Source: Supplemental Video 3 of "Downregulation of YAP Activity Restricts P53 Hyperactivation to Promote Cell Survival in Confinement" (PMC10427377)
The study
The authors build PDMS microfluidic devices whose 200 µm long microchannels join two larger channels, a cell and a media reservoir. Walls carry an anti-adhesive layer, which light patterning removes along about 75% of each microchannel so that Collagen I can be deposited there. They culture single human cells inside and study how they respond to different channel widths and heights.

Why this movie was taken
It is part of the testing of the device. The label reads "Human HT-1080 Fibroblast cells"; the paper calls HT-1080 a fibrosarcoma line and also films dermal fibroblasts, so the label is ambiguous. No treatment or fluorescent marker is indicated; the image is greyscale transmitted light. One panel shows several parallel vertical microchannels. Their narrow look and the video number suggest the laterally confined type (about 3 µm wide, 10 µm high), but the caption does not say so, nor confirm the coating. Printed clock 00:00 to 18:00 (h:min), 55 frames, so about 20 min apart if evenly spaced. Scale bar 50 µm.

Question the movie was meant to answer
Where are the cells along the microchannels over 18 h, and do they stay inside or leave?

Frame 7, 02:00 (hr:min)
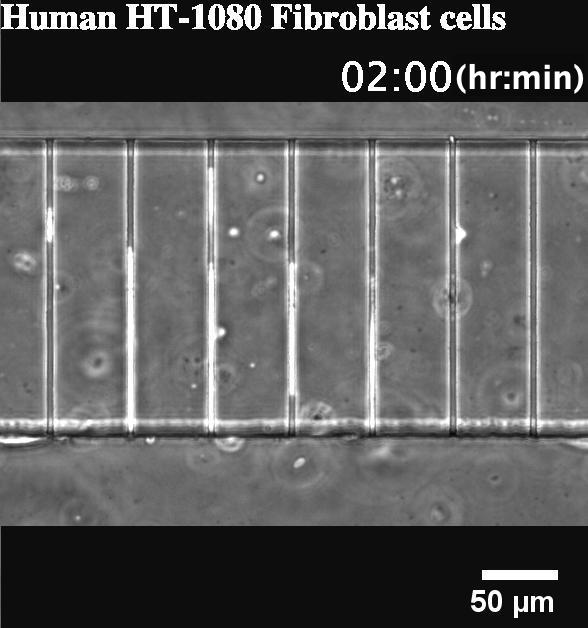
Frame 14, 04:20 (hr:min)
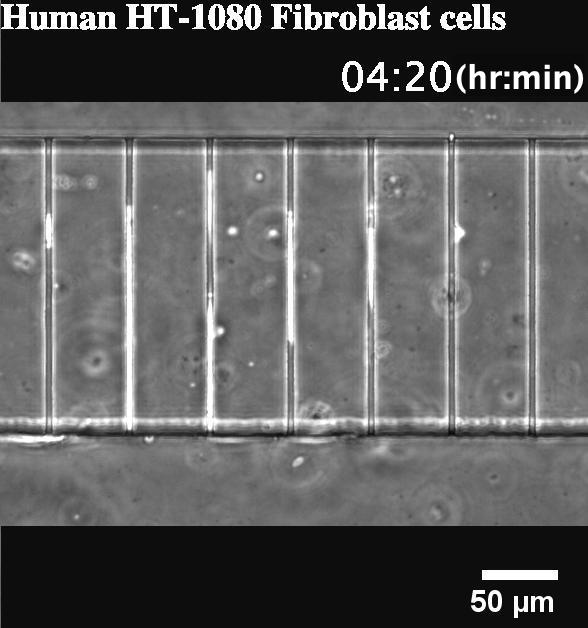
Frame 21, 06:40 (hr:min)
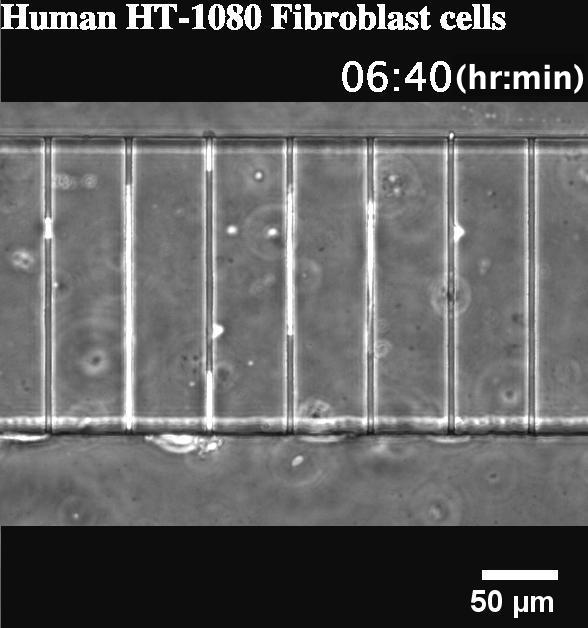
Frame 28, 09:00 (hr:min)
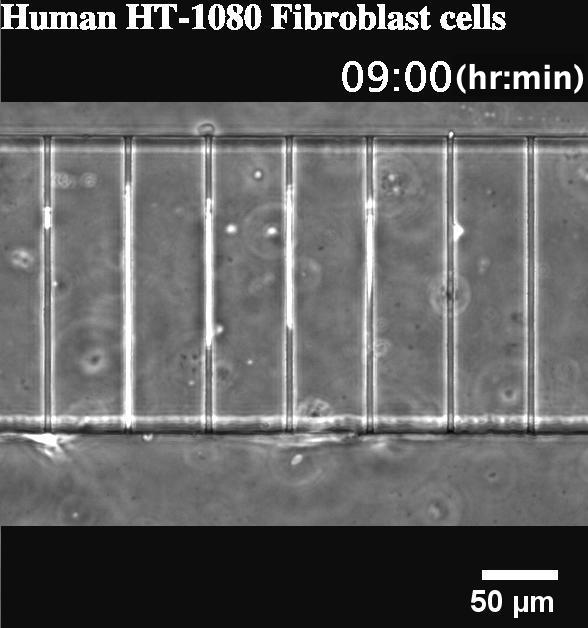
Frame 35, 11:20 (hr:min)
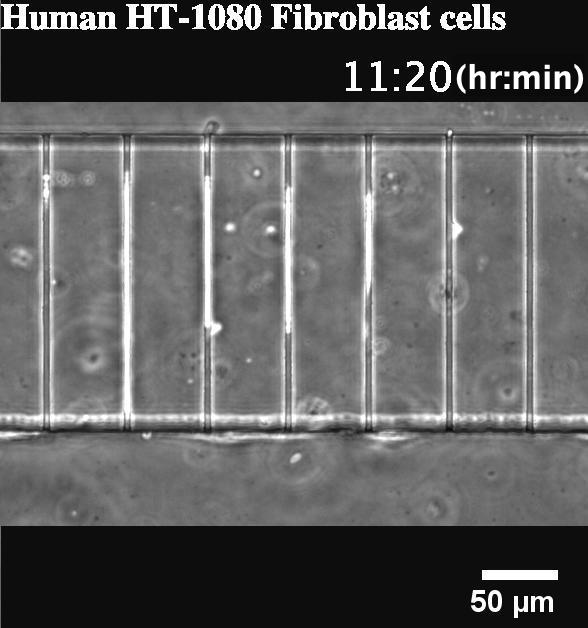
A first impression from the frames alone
The trailing cell surges inward in the same interval that the leading body leaves the channel, as if a plug had been released. Frames: by 06:40 a short body sits against the far mouth. The trailing column sits at the loading mouth, with an empty stretch of about 130 µm between them. At 07:00 the leader is only pushing out and the trailing front has hardly moved. By 07:20 the leader is out and the trailing front has begun to gain. By 08:00 it has gained about 100 µm in total, at about 2 µm/min, after hours of retreat. Established: cells that fill narrow channels can act as hydraulic plugs and feel hydraulic resistance, and some move by water permeation. Inference: two plugs would trap fluid between them. Fluid entering that space could push both apart, which would explain the earlier opposite movements, and the leader's exit would remove the load on the follower. The notes favour contact with a passing reservoir cell, which fits the timing equally well. This is a single event.

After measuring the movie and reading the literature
A backed-out cell re-enters its narrow channel
In one channel, a cell that had backed most of its body out of a narrow channel ran back in just after another cell squeezed most of the way out of the far end; lone cells make similar runs in wider channels, so a released fluid plug is not needed to explain it.

This is one event in one channel, and its cause cannot be tested here: there is no dye, bead or membrane marker, frames are 20 min apart, and no second leader exit exists to compare.

In the third channel two bright bodies lie end to end until about frame 12, then separate. The upper one moves to the far mouth and the lower one withdraws; the gap grows from 21 to 141 µm by frame 22. The lower front then runs inward at about 2 µm/min, 107 µm in one hour. The first reader saw this correctly.

Two details change its meaning. The withdrawing cell was leaving: its length inside fell from 81 to 37 µm while a blebbing mass outside the mouth grew about fourfold, and the mass vanished as the column lengthened. That this mass is its own rear is inferred. The leader's exit is also no clean unplugging: most had passed out by frame 22, its rear did not move during the first surge interval, and a remnant seems to stay until about frame 40 (visual only, brightness test inconclusive).

Runs from the loading end without a leader are common in Video 1: 11 turns, 68-121 µm in 100 min, in 3 of 4 lanes tracked and none in the fourth. Those channels look wider. In this movie's narrow channels only one lone column, of 3 others tracked, exceeded 60 µm in an hour (63 µm), so the full size of this surge is unmatched in its own geometry. That counts against a plain shuttling account and keeps the plug idea alive, at low odds.

A reservoir cell touches the protruding rear at frames 20-22, but contact is a weak trigger: 1 of 11 evaluable episodes of activity at the four mouths preceded a surge, and 8 of 11 Video 1 turns had no marked activity.

A plug needs a seal. The paper's BSA-FITC images show dye along a vertically confined channel holding a cell, with both ends open; this weakens a seal without refuting it for two cells.

The paper uses the movie for entrapment and excludes channels with more than one cell; Figures 1 and 2 and Supplementary Figures 2 and 3 do not show the event. Pole-to-pole reversal in short lanes is published, as are one-dimensional contact repulsion and pressure-induced reversal in similar channels. Verdict: surge real, plug release unsupported but not refuted, interest low. Beads in doubly occupied channels at one-minute intervals would decide.

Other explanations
Hydraulic plug release (about 0.07). For: order in time, opposite movements beforehand, and no equal surge by a lone cell in this geometry. Against: leader's rear still in the first surge interval and a remnant apparently left in the mouth (visual); gap shrank 28 µm in that interval (about 840 µm³ if 3 x 10 µm), so fluid had to leak past an end; separation steps uncorrelated (r = 0.09, 9 steps, too weak to exclude coupling). The source's BSA-FITC images show dye along a vertically confined channel holding a cell (1 example; both ends open), which argues against a tight seal but does not test a two-cell gap. Not refuted.
Leader-follower contact repulsion (about 0.4 for the earlier separation, not the surge): they abut until about frame 12 and part; 1 pair, and they could be daughters or fragments of one cell.
Follower attracted into vacated space (about 0.05): 1 event.
Different cell entering (about 0.05): the passing cell is still outside at frames 24-25.
Drift or focus artefact (below 0.02): neighbouring channels and debris steady.

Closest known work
Nearest opened: PMC7153896 (passages): single cells on short adhesive microlanes migrate pole to pole and reverse at the ends, reversal about 100 min, 0.4-0.6 µm/min. Same: repeated reversal in a bounded lane. Different: flat lanes, slower, no second cell. Left as new: only one re-entry after a partial exit, next to another cell's exit.
PMC11495937 (passages): HT-1080 cells in 200 µm channels reverse under imposed fluid force; hydraulic resistance suppresses this. Different: external pressure, no two-cell plug.
PMC3773336 (passages): one-dimensional collision assay; neural crest cells repolarise and separate. Different: cell type, open lines, head-on.
Not opened, search abstract only: PMC6589087 (fibrosarcoma repelled by epithelial cells); PMC13117676 (leader-follower coupling in one-cell-wide channels by branch choice).
No paper on plug release between two cells in one channel found in 8 searches, which is not exhaustive.

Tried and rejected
Contact as the favoured trigger: lowered after 1 of 11 evaluable outside-activity episodes preceded a surge and 8 of 11 Video 1 turns had none. Brightness test for the leader remnant: inconclusive. Leader-follower step correlation: r = 0.09, 9 steps, too weak. Automatic front tracking in channel 3 before frame 13: unreliable as the bodies merge, steps at frames 8 and 11 discarded. Channel 4 single-step jumps of 1.4-1.9 µm/min are back-and-forth shifts, not counted. The retreat after frame 42, as the remnant disappears, was not tested. Video 2 contact timing: the neighbour arrives at about frames 31-33, not clearly before the advance at 30-31, so it is not counted as support.

